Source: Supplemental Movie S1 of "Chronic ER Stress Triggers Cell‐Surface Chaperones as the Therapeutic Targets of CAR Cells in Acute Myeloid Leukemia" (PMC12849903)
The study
The authors look for proteins on the surface of AML cells and build CAR-NK92 cells, a human natural killer line carrying a chimeric antigen receptor against one of them, the chaperone HSP90B1. They test these effector cells on AML lines in culture.

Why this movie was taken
It is live imaging of the co-culture. The targets are MV4-11 cells (human AML line, FLT3-ITD mutation), pre-labelled red with the membrane dye CM-DiI. Green is ambiguous: a caspase-3/7 reagent turns green in cells with active caspase-3/7, but the CAR construct also carries a GFP marker, so effector cells may be green too. The single panel appears to overlay fluorescence on a transmitted-light image. Scale bar 20 µm. There are 36 frames; frame interval, total time and effector-to-target ratio are not stated for this movie. A second movie uses patient cells; the file label and the red dye pattern point to this one.

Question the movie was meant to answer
What happens, if anything, to red-labelled target cells in the presence of the effector cells, and over what time?

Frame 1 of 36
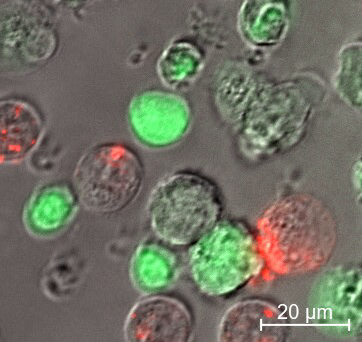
In this co-culture, CAR-NK92 cells meet MV4-11 leukaemia cells, and the experiment asks whether contact leads to target death. In other work, an NK cell that recognises its target forms a tight synapse, moves its lytic granules there and releases perforin and granzymes. Granzymes can activate caspase-3/7, giving shrinkage and blebbing, whereas heavy perforin damage can make a cell swell and lyse. Here the CAR should direct that machinery to HSP90B1 on the AML surface.

Five MV4-11 cells carry CM-DiI, mostly in internal spots that suggest endocytosed membrane. Four are round with an intact outline and show no clear caspase/GFP signal, so they give no sign of apoptosis yet. The fifth is already pressed against a granular, caspase/GFP-positive cell, probably an effector. Its CM-DiI is concentrated at the contact, where the signals overlap, which could mean membrane clustering, transfer or simply overlapping cells. This target looks large and pale, perhaps already damaged, but one frame cannot show swelling.

The DiI-negative cells range from dim and granular to small, uniformly bright ones. They could be effectors with different GFP levels, or dying cells with active caspase. Debris and ragged cells show that some death probably preceded filming. A DiI-positive target that gains the signal later would be more informative.

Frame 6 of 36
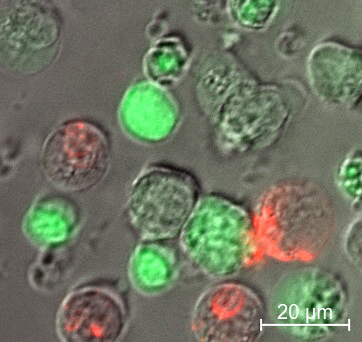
The effector-like cell keeps its grip on the large, pale MV4-11 cell, whose membranes are reorganising. Its CM-DiI, at first patchy at the contact, gathers into a dense band along the interface and then around the adjoining lower edge. Grainy contents lie behind the band, while the far side stays paler and smoother inside a thin, continuous rim. Labelled membrane and organelles may be moving toward one side, or the cell may be turning. The target stays about 18 µm wide and gains no caspase/GFP signal. It may therefore not yet have received a lethal hit, or caspase activation may not have followed yet; a membrane leak is possible, but nothing here reports one. Signal overlap stays at the contact, giving no evidence of dye uptake by the partner.

The other MV4-11 cells still in view remain round and caspase/GFP-negative. One separates from a small bright neighbour without visible injury, so proximity alone has not triggered death. Their internal CM-DiI shifts, even forming a ring in one, probably through membrane traffic or cell rotation.

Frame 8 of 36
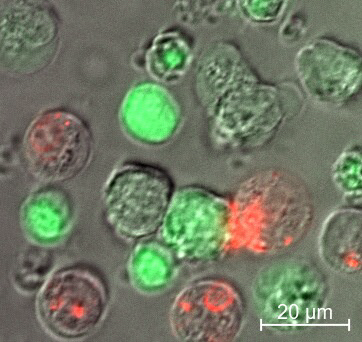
The effector-like cell and the pale MV4-11 cell stay locked together while the target's labelled membranes keep regrouping. The pair drifts about 5 µm as a unit, in the same direction as several other loose cells, without coming apart, so the contact is real adhesion. Their interface also flattens, as expected if the two cells are pressed closely together. The CM-DiI tail along the target's edge retracts and breaks up, leaving a broad patch at the contact and an isolated spot on the far side. Membranes are probably pooling toward the contact, although rotation of the target could add to this.

Grainy contents now reach across what had been a smoother far side, within a thin continuous rim, so this is a filled cell and not an emptied blister. It neither bursts nor gains clear caspase/GFP signal, and CM-DiI does not spread through the partner.

The other MV4-11 cells stay round and caspase/GFP-negative. The ring in one persists as it moves, suggesting a stable internal compartment, perhaps a vacuole.

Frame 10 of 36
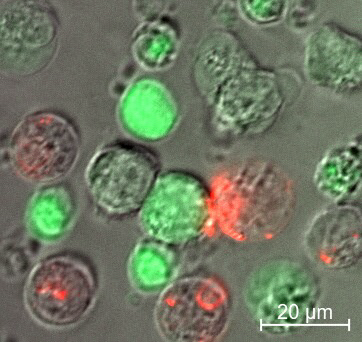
The effector-like cell still holds the pale MV4-11 cell, but their junction is changing shape. The effector rounds up, its flat face becomes convex, and a notch opens at the lower edge of the contact. Rising cortical tension or early loosening of the synapse could do this, though the pair still travels together and has not separated. A DiI-negative cell stays attached to the effector's other side.

The target's CM-DiI passes from a broad patch through a branched shape to a broad band that still reaches several micrometres into the cell, with a tail along the lower edge again. The tail's return argues against the steady pooling I proposed; reversible membrane movement or rotation fits better. A small CM-DiI-rich piece now bulges at the notch and overlaps the effector signal, perhaps a stretched membrane fragment, but transfer is unproven.

The target shows no rupture or clear caspase/GFP signal, and its width, about 18 to 19 µm, has not clearly changed. The other MV4-11 cells remain round and negative, and the ring-shaped compartment persists.

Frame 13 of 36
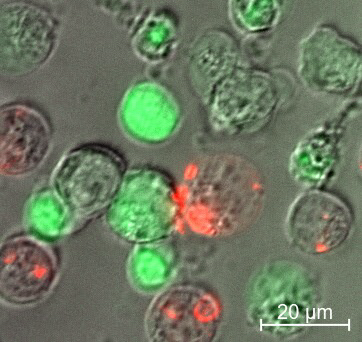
The effector-like cell keeps its hold while the engaged MV4-11 cell's labelled membrane separates into distinct domains. The CM-DiI band first draws out along the upper edge, then pinches into an isolated, rounded piece. A strip stays on the effector's face, and the rest condenses into a compact mass just inside the target, with a gap between them. Vesiculating or beading membrane could give this pattern, though rotation could contribute. The strip's tight association with the effector makes membrane capture (trogocytosis) plausible, but CM-DiI does not spread deeper into that cell.

The junction does not open further and the pair travels about 7 µm together, weakening my suggestion of early loosening. Other loose cells shift the same way while several others stay put, so the movement is probably passive drift, and it brings the attached DiI-negative cell against a small bright neighbour.

The target gains no clear caspase/GFP signal and stays about 19 µm wide. The other MV4-11 cells still in view also stay round and negative, including one beside a granular, caspase/GFP-positive cell.

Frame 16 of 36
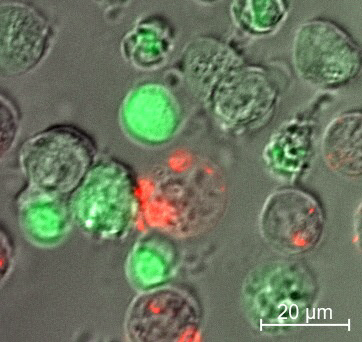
The effector-like cell keeps its grip on the pale MV4-11 cell as the pair drifts about 8 µm, leaving one small bright neighbour behind. The target's CM-DiI domains remain mobile: the rounded upper piece approaches the contact strip, then slides away along the edge and widens to roughly 6 µm, while the inner mass folds and then abuts the strip. That closes the gap I described, so those two domains had not durably separated; rotation or flexible internal membrane fits better than progressive fragmentation. Overlap stays confined to the effector's contact edge, leaving trogocytosis possible but unproven.

The target remains unruptured and caspase/GFP-negative, but at 19 to 20 µm it is now slightly wider than the roughly 18 µm seen at the start. Slow swelling is possible, as is flattening or a focus shift. The effector lengthens slightly, and a refractile spot stands out on its side away from the target; its identity is unknown.

Elsewhere, a small DiI-negative, caspase/GFP-positive cell that was already lobed keeps reshaping its lobes, suggesting continuing apoptotic blebbing in a cell of uncertain origin. Another DiI-negative cell smooths its angular outline, probably through active cortical remodelling. Visible MV4-11 bystanders stay round and negative.

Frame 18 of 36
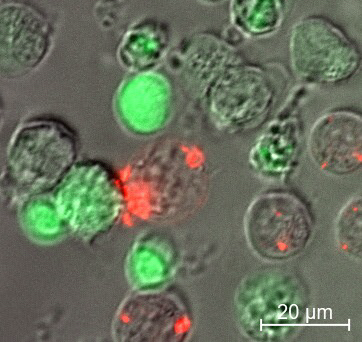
The effector-like cell keeps its hold on the pale MV4-11 cell while rounding up and roughening its surface. Fine ridges and a scalloped free edge appear, probably actin-driven ruffles or microvilli, although a focus shift could exaggerate them. Its refractile spot fades almost completely. The drift also brings it up against a small bright cell, without loosening its grip on the target.

In the target, the rounded CM-DiI domain looks ring-like, then slides about an eighth of a turn farther around the edge and grows a short tail. The mass at the contact stays put and presses against the strip. Simple whole-cell rotation cannot explain both, so labelled membrane is probably mobile on the free side but held or trapped near the synapse. The target's interior looks coarser, yet it neither ruptures nor gains clear caspase/GFP signal, and overlap remains at the contact edge.

The visible MV4-11 bystanders stay round and negative, including one lying against another small bright cell. In that bystander the CM-DiI ring is still open in frame 17 and looks like a compact spot in frame 18. It stays at the same place on the cell's edge, so a ring seen at a new angle or focus fits as well as real collapse.

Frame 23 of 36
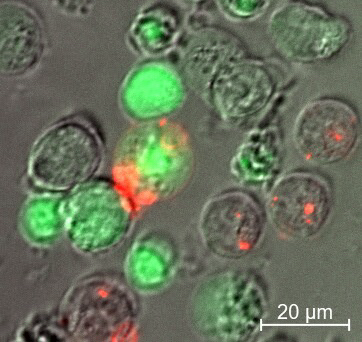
The MV4-11 cell held by the effector now activates its caspase-3/7 death programme. It stays negative through frame 21, gains a faint internal signal in frame 22, and by frame 23 has a bright core with weaker signal around it. If this is the common DNA-binding type of caspase reagent, the core is probably the nucleus. GFP transfer is less likely, because the signal is strongest away from both the synapse and the bright neighbour now close to the target.

Granzyme delivery would explain this: in HeLa targets attacked by NK92-derived cells, caspase-3 activity followed granzyme B activity by about 6 minutes [PMC6092488]. Death-receptor signalling or earlier injury could also have started it. The target has been 19 to 20 µm wide, slightly wider than at the start, and does not burst. Its rounded CM-DiI domain reopens into a ring, largest at about 6 µm as the signal appears. A similar ring in a caspase-negative bystander means that this need not be part of dying.

The effector smooths its ruffles and stays attached. Its DiI-negative neighbour raises a clear margin around its granular body, either blebbing or active protrusion. The visible MV4-11 bystanders remain negative, so death is still confined to the engaged target.

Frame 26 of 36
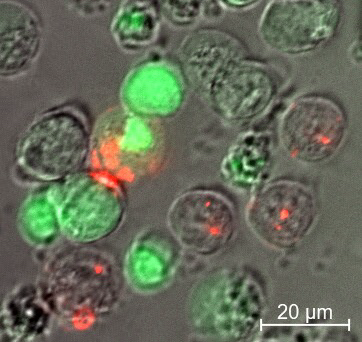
The engaged MV4-11 cell is moving from caspase activation into execution, and its nucleus is probably condensing. The caspase-3/7 signal, first a fuzzy core with haze around it, draws into a bright, sharp-edged wedge while the surrounding haze weakens by about a third. That fits a DNA-bound reporter in collapsing chromatin, and makes GFP transfer still less likely. The cell does not burst but shrinks, from about 19 µm wide to about 17 µm. In other cells, ion and water loss produces such apoptotic volume decrease [PMC3901126], so the slight widening before caspase activation has reversed.

Its CM-DiI ring slides along the free edge, closes into a compact spot, then blurs into a faint patch, so the domain does not keep swelling. The mass near the contact divides into rounded lobes, probably vesiculating membrane. A dense strip stays at the effector's face as the pair pivots, but it could belong to either cell, so it does not settle whether membrane was captured.

The effector has not let go of its dying target. The MV4-11 bystanders stay caspase-negative. One, now beside debris, shows the same CM-DiI ring seen earlier, open again and jutting from its edge. It is therefore not a new apoptotic bleb.

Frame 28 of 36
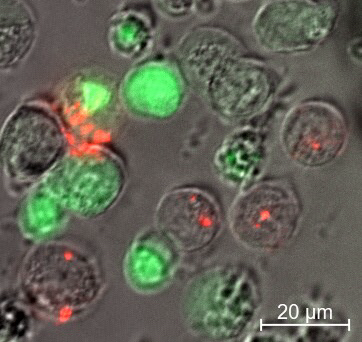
The dying MV4-11 cell stays attached to the effector while its nucleus goes on condensing and its internal membranes break up further. It pulls clear of the bright neighbour yet keeps its wedge-shaped caspase-3/7 signal, so that signal belongs to the target and is not overlap from the neighbour. The wedge loses roughly a quarter of its area, so chromatin collapse is probably still under way. The CM-DiI mass separates into a row of distinct lobes between nucleus and synapse, consistent with apoptotic vesiculation.

The target has also been pushed against the DiI-negative cell beside the effector, and CM-DiI now follows that cell's outer margin along the new contact. Labelled membrane bordering a partner is therefore not unique to the synapse. At the effector's face the dense strip loosens into a ragged patch, with small pieces overlapping the effector's edge. They could be captured fragments, but a tilted interface would look similar. The effector also elongates toward its attached bright neighbour, probably through cortical remodelling or pulling.

In the MV4-11 bystander near debris, the ring at the edge looks compact again while the cell stays whole and round. Another now touches a bright cell, but all visible bystanders remain caspase-negative.

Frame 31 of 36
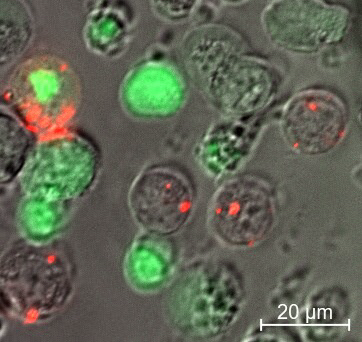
The dying MV4-11 cell remains in apoptosis without visibly coming apart, and the effector still has not released it. Its caspase-3/7 signal stays in a compact, irregular core that contracts only a little more while the haze around it keeps fading, so nuclear collapse is slowing. Around the core the cell keeps a rounded outline, about 16 to 17 µm wide and now easier to see, though focus may contribute. The labelled membrane along the DiI-negative neighbour first thins to a line. Then a small, rounded CM-DiI-bearing body appears at the end of that contact, probably a bleb or shed vesicle, and another labelled spot appears on the free side.

The CM-DiI lobes regroup near the synapse, while the ragged patch tightens into a narrow band along a smooth boundary. The pieces that overlapped the effector disappear, so I no longer read them as captured fragments; a tilted interface explains them better, and trogocytosis remains unproven. The effector also rounds up again, so its elongation was transient.

The MV4-11 bystanders stay round and caspase-negative, including the one still touching a bright cell.

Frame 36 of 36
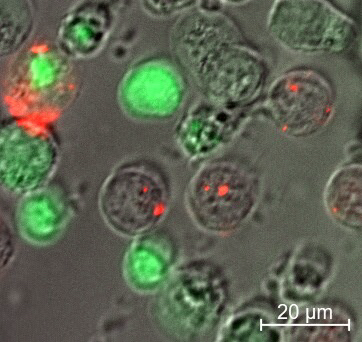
The effector keeps its grip on the apoptotic MV4-11 cell to the end, 14 frames after caspase-3/7 signal first appeared. In other work, target caspase activation helps killer cells detach, so this synapse is unusually persistent or the interval is short. The pair drifts together while the effector's bright neighbour stays put, reducing their contact to almost nothing. The target contact is probably the stronger one.

In the target, the caspase-positive core becomes slightly narrower and more ragged but does not split, and the cell does not burst. The pair reaches the edge of the field, so the target's full size and the fate of the small body at its edge can no longer be followed. Its CM-DiI lobes merge into a broad mass, then partly separate, while a cap forms at the free pole. Dye still overlaps only the effector's contact edge, with none visible deeper inside that cell, leaving trogocytosis unproven.

Visible MV4-11 bystanders remain caspase-negative, including one entering the field. This is consistent with contact-linked killing, but one death without control cells cannot establish CAR dependence.

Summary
A CAR-NK92 cell should dock on an AML cell, form a synapse and deliver perforin and granzymes, which can switch on the target's caspases. Here a granular, caspase/GFP-positive cell, probably an effector, already grips one MV4-11 cell in frame 1 and never lets go. Through frame 21 the target stays caspase-negative. It is already pale and larger than its neighbours, and it widens slightly, from about 18 µm to 19 to 20 µm. Its CM-DiI-labelled membrane concentrates at the contact, while other domains move around its free edge (frames 10 and 18). A faint caspase-3/7 signal appears in frame 22 and is bright by frame 23. By frame 26 it has drawn into a sharp wedge, probably condensing chromatin, and the cell has shrunk to about 17 µm. The core contracts further to about frame 31, then changes little. The labelled membrane breaks into lobes that regroup, but the cell neither bursts nor visibly fragments. The visible MV4-11 bystanders stay round and caspase-negative; the CM-DiI ring that juts from one near frame 26 had been there long before. The frame interval is unknown, so these times cannot be converted to minutes.

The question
Partly. One MV4-11 cell in sustained contact with a probable effector activates caspase-3/7: it is negative through frame 21, positive from frame 22, condensed and shrunken by frame 26, and still attached in frame 36. An internal signal away from the synapse makes GFP transfer unlikely. Targets without such a sustained contact remain negative, even when some touch other bright cells, which is consistent with contact-linked killing. The movie does not show first contact or granule release, and nothing in it reports whether the target was already injured in frame 1. It gives only a lower limit of about 21 frames from contact to caspase signal. With one death, ambiguous effector identity and no CAR-negative control, it cannot show that HSP90B1 recognition caused the death.

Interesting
1. The effector holds its target for 14 frames after caspase signal appears. Strong CAR binding may delay detachment and limit serial killing. The persistence is certain, but its cause is not. Timed contacts could be compared between CAR and parental NK92 cells, and with caspase inhibited.

2. The target's CM-DiI concentrates at the synapse from frame 1, long before caspase signal. This could be membrane repair, receptor-driven clustering or trogocytosis. I am confident of the polarity but not of the mechanism: no dye is seen deeper in the effector, and around frames 28 to 30 labelled membrane also borders a second, DiI-negative cell. Lysosome-exocytosis markers in targets, perforin-deficient effectors, and flow cytometry of dye in separated effectors would discriminate.

3. The target is about 18 µm wide at the start, against about 15 µm for bystanders. It widens by 1 to 2 µm before caspase activation and then shrinks to about 16 to 17 µm. Sublethal perforin swelling could precede granzyme-driven death, or a larger cell may have flattened or shifted in focus. The shrinkage is fairly secure; the swelling is less so, because the rim is faint. Imaging from before contact with calcium and propidium iodide reporters, with and without granzyme B inhibition, would test this.

